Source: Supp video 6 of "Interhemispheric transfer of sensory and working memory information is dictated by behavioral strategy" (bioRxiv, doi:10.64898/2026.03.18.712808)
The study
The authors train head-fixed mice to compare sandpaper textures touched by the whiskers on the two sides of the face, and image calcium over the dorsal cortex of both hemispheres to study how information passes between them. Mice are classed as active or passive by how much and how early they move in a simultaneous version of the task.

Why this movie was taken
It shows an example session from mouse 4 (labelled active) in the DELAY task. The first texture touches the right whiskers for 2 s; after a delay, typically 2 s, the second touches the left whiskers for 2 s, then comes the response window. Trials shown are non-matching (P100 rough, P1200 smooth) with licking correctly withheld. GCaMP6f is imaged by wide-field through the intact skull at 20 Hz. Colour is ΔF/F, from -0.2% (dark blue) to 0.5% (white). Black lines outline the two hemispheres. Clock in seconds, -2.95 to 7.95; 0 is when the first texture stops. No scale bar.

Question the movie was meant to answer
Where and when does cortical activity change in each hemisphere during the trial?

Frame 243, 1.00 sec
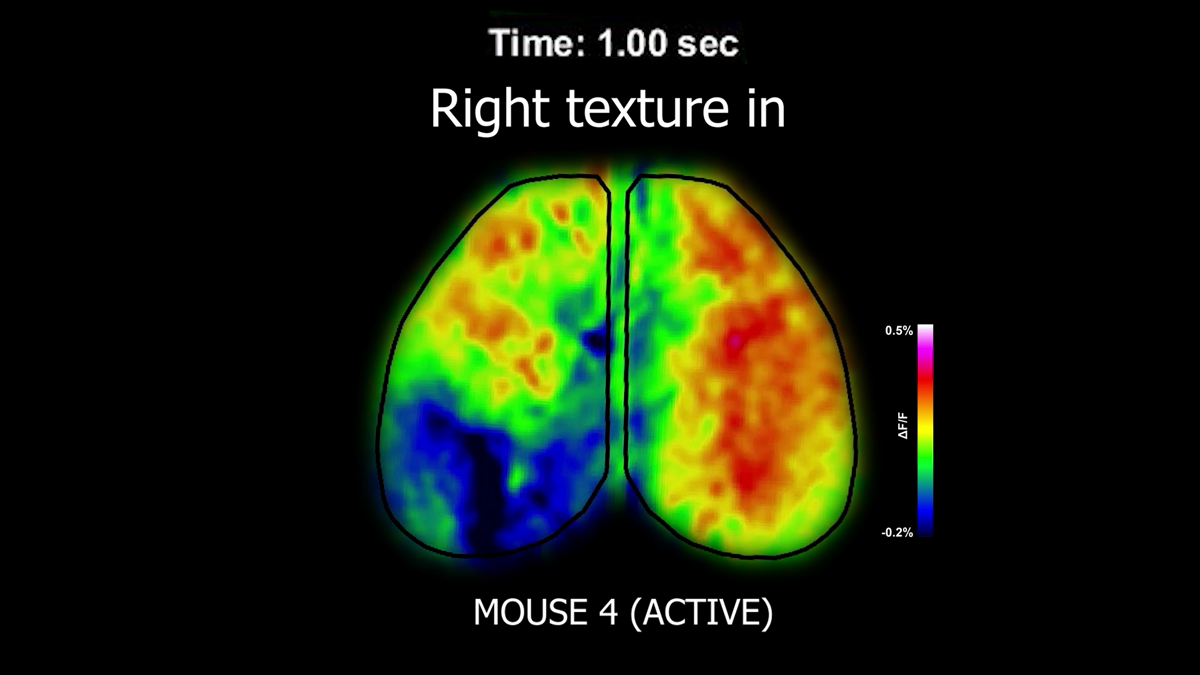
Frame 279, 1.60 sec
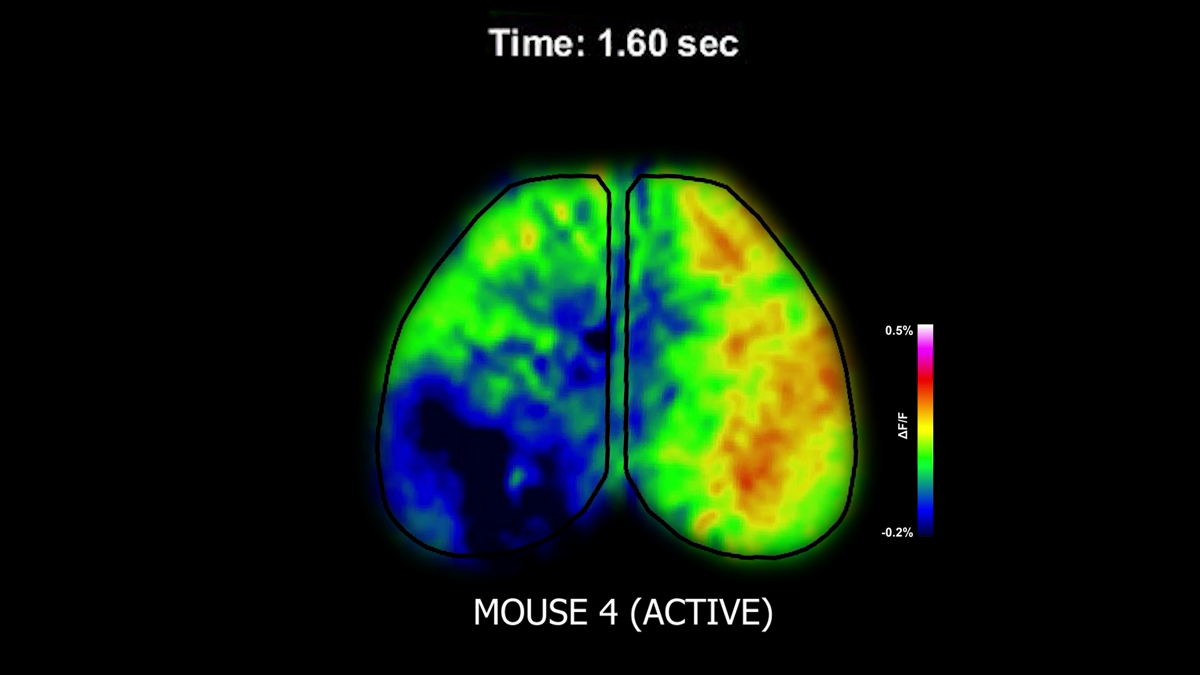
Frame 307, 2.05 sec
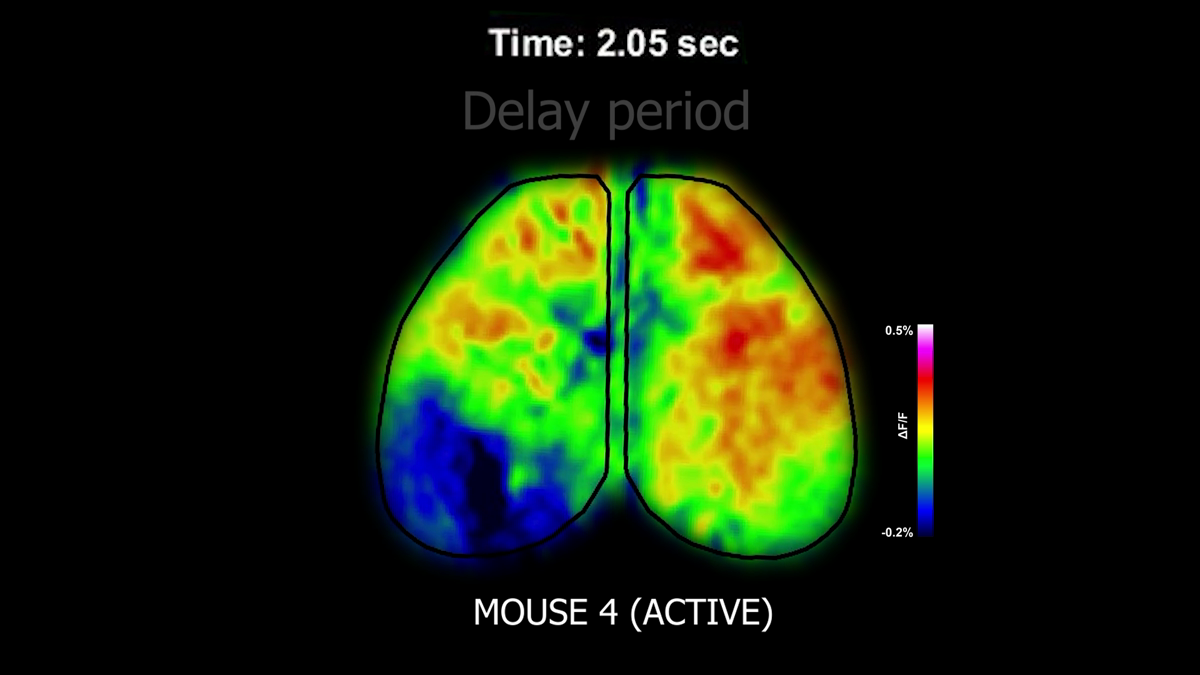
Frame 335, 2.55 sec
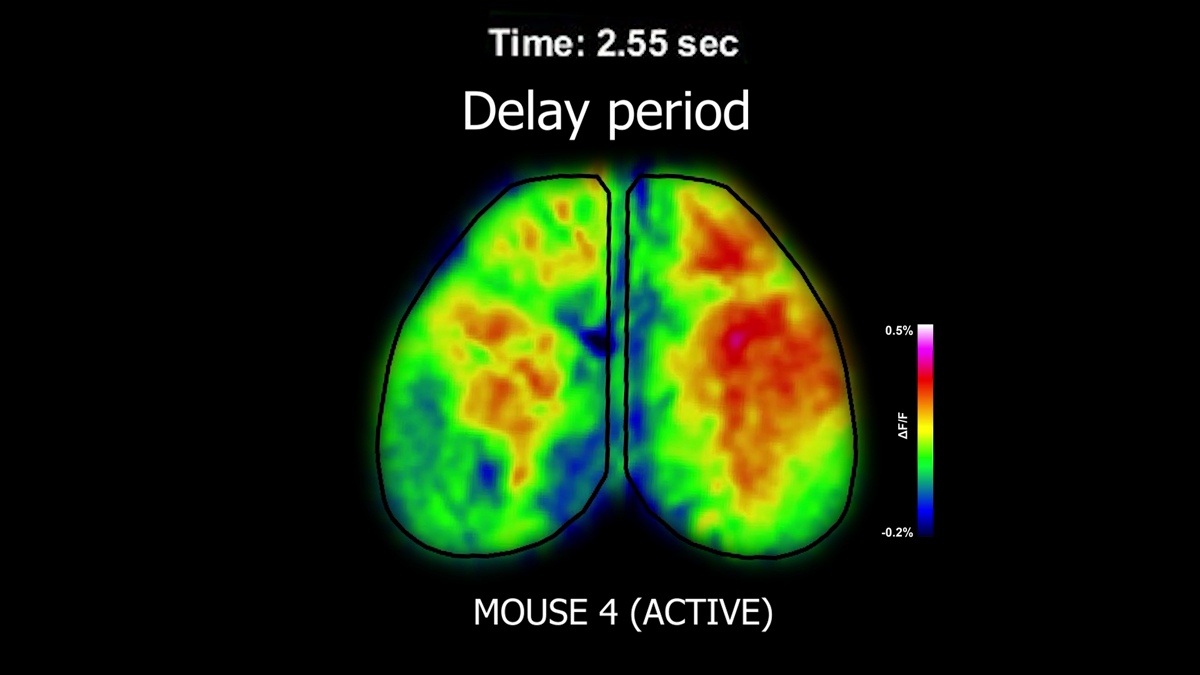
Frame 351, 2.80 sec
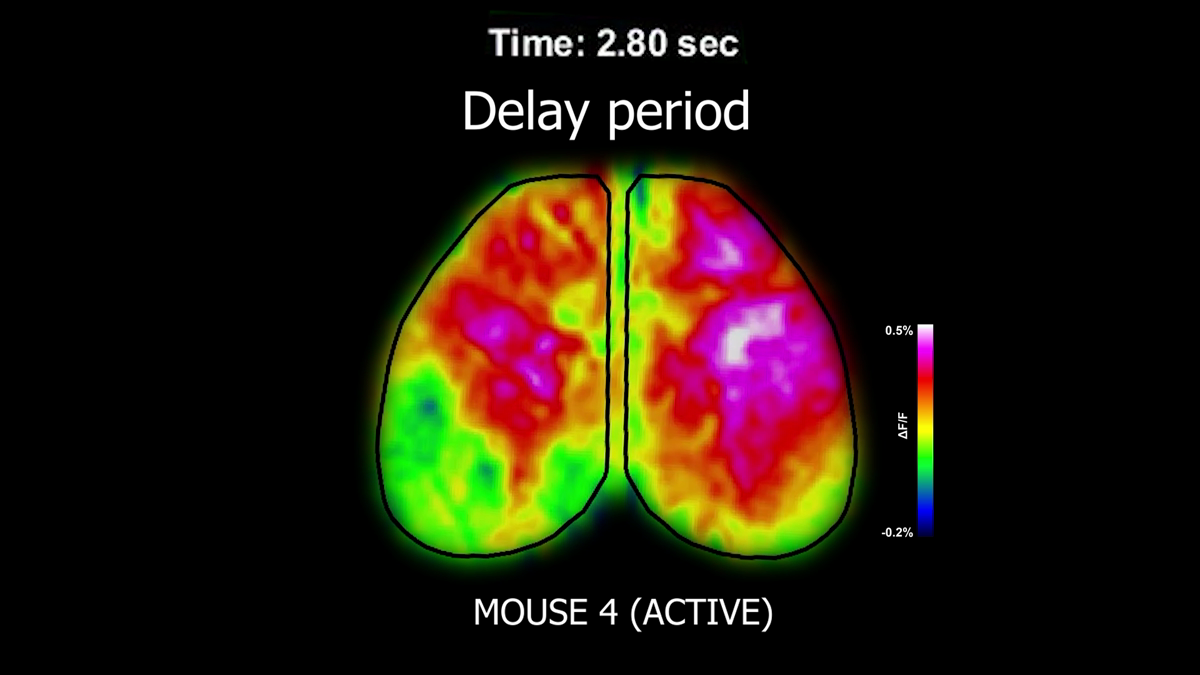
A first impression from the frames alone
In both touches, activity outlasts touch onset mainly in the hemisphere on the same side as the touched whiskers. Frames: after the first texture stops, left (contralateral) barrel cortex peaks and is near or below baseline by about 1.0-1.6 s, while right lateral cortex stays near 0.2-0.3%. During the second touch the advantage reverses: right lateral cortex is strong at 4.15-4.20 s, then falls to about 0-0.15% or less by 5.25-5.45 s, while left lateral cortex holds about 0.2-0.3%. Established: whisker input is crossed and callosal axons join the two barrel cortices. Inference: the reversal with touched side could mean that a trace is handed to the opposite hemisphere, or that contralateral cortex is actively quenched after onset. Contralateral blood absorption and lateralized movement could produce the same pattern.

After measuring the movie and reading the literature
Brain side opposite the touch dims more
In one averaged session of one mouse, one to two seconds into each whisker touch the brain side opposite the touched whiskers became dimmer than the other side; the authors already report this for the first touch, and in the barrel cortex of this mouse's own session averages it is close to absent for the second touch.

The test that matters most cannot be run: the right whiskers are always touched first, so touched side, order and movement are confounded. And the nearest check, mouse 4's own session means, goes against the second half of the claim in barrel cortex (Fig. S3b).

What is seen is one averaged session. After the right texture arrives both hemispheres peak; by 1-1.7 s left/right are -0.01/0.17% in barrel cortex and -0.16/0.21% in the area behind it. After the left texture arrives the sign turns: at 5.2-5.9 s barrel cortex is 0.15/0.00%, S2 0.23/0.02%. Baseline asymmetry is 0.001%, and shifting the boxes keeps the sign in 81 of 81 cases for barrel cortex, S2, RL-AL and P in both touches. So 2 of 2 touches here show it. The maps of the two imbalances differ (r = -0.05), and the second touch starts from a clipped delay peak.

The contralateral side falls more each time. The ipsilateral side is not idle: it falls partly but stays above baseline in the first touch, and in the second S2, RL-AL and P do not fall.

Elsewhere: the authors report the first half as a left-to-right barrel-cortex switch with left posterior suppression, and 8 of 8 example days show a right lateral patch. By eye, left barrel cortex dips in the first touch in 5 of 5 mice. In the second touch right barrel cortex falls clearly below baseline in 1 of 5, mouse 5, with only a modest left advantage. The one comparable movie, a passive mouse, has left S2 high but no left advantage in barrel cortex.

My preferred reading, about 55%, is a larger contralateral fall plus a small real ipsilateral response. The right patches in Fig. S8 count against a pure contralateral dip. Hand-over remains possible, but curve crossing alone does not show it and texture decoding in mouse 4 is weak. Blood may contribute: at 405 nm left barrel cortex drifts to about -0.3% in the first touch, yet 405 reproduces neither the left P dip nor the second-touch difference; this is one passive mouse. Cause is untested.

The nearest outside paper opened describes contra/ipsi competition in barrel cortex. What remains new is the second-touch reversal, in one session, weakly supported. A reversed-order session with paired wavelengths and whisker tracking would decide.

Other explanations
1. Interhemispheric hand-over (the authors' first-touch account), about 20%. For: 8 of 8 example right patches in Fig. S8; crossing at 0.39 s; single-trial switches in Fig. 7e-g. Against: a dip on one side alone also makes the curves cross; in mouse 4 the right-BC weight is slightly negative (Fig. 8d), and texture accuracy exceeds the 2-SD shuffle band only briefly, shortly before 2 s (Fig. S9a), so little texture information is shown in this mouse. It does not predict the second touch.
2. Mainly blood absorption, about 15%. For: one wavelength, uncorrected; at 405 nm left BC drifts to about -0.3% in the first touch, deeper than right BC (Fig. S5d). Against: at 405 nm left P barely dips while it dips strongly at 473, and there is no clear side difference in the second touch; 405 is absorbed more by blood than 473 (established knowledge), so its size cannot be subtracted directly. One passive mouse only.
3. Lateralised whisking or posture as sole cause, under 10%. Low CR body movement in the first touch argues weakly against; whiskers and side not measured.
4. Display artefact, under 3%: symmetric baseline, sign reverses.

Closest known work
Closest: the source preprint (text and figures opened); the first-touch half is the same finding.
Nearest other paper opened: PMC7616379 (passages). Same: contralateral and ipsilateral whisker coding in mouse barrel cortex, with suppression between contra- and ipsi-coding ensembles. Differs: two-photon cells, passive deflections, no late left/right comparison.
PMC7142160 (passages): wide-field GCaMP6f in whisker texture learning, association cortex suppressed before touch; no hemisphere comparison.
PMC12119086 (passages): haemodynamic occlusion confounds wide-field calcium imaging; visual and frontal cortex.
PMC5160353: abstract only, unilateral training and bilateral barrel cortices. Pala and Stanley 2022 seen only as a reference; not opened.
Left as new: only the second-touch reversal, seen in one averaged session and weakly supported elsewhere.

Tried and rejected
The unscaled colour decode gave large colour errors; refitted, values barely changed. Mirror-image idea rejected (r = -0.05). Fixed left/right offset rejected (baseline 0.001). Box placement tested by shifts. My first statement that ipsilateral cortex falls in both touches was wrong for S2, RL-AL and P in the second touch, and my 'right side flat' reading is limited by Fig. S8. Body-camera video not quantified: front view, texture hides whiskers, the sampled trial is a Hit. Fig. S3b was read by eye, not digitised. Seven searches gave no earlier late reversal; this is not proof of absence.

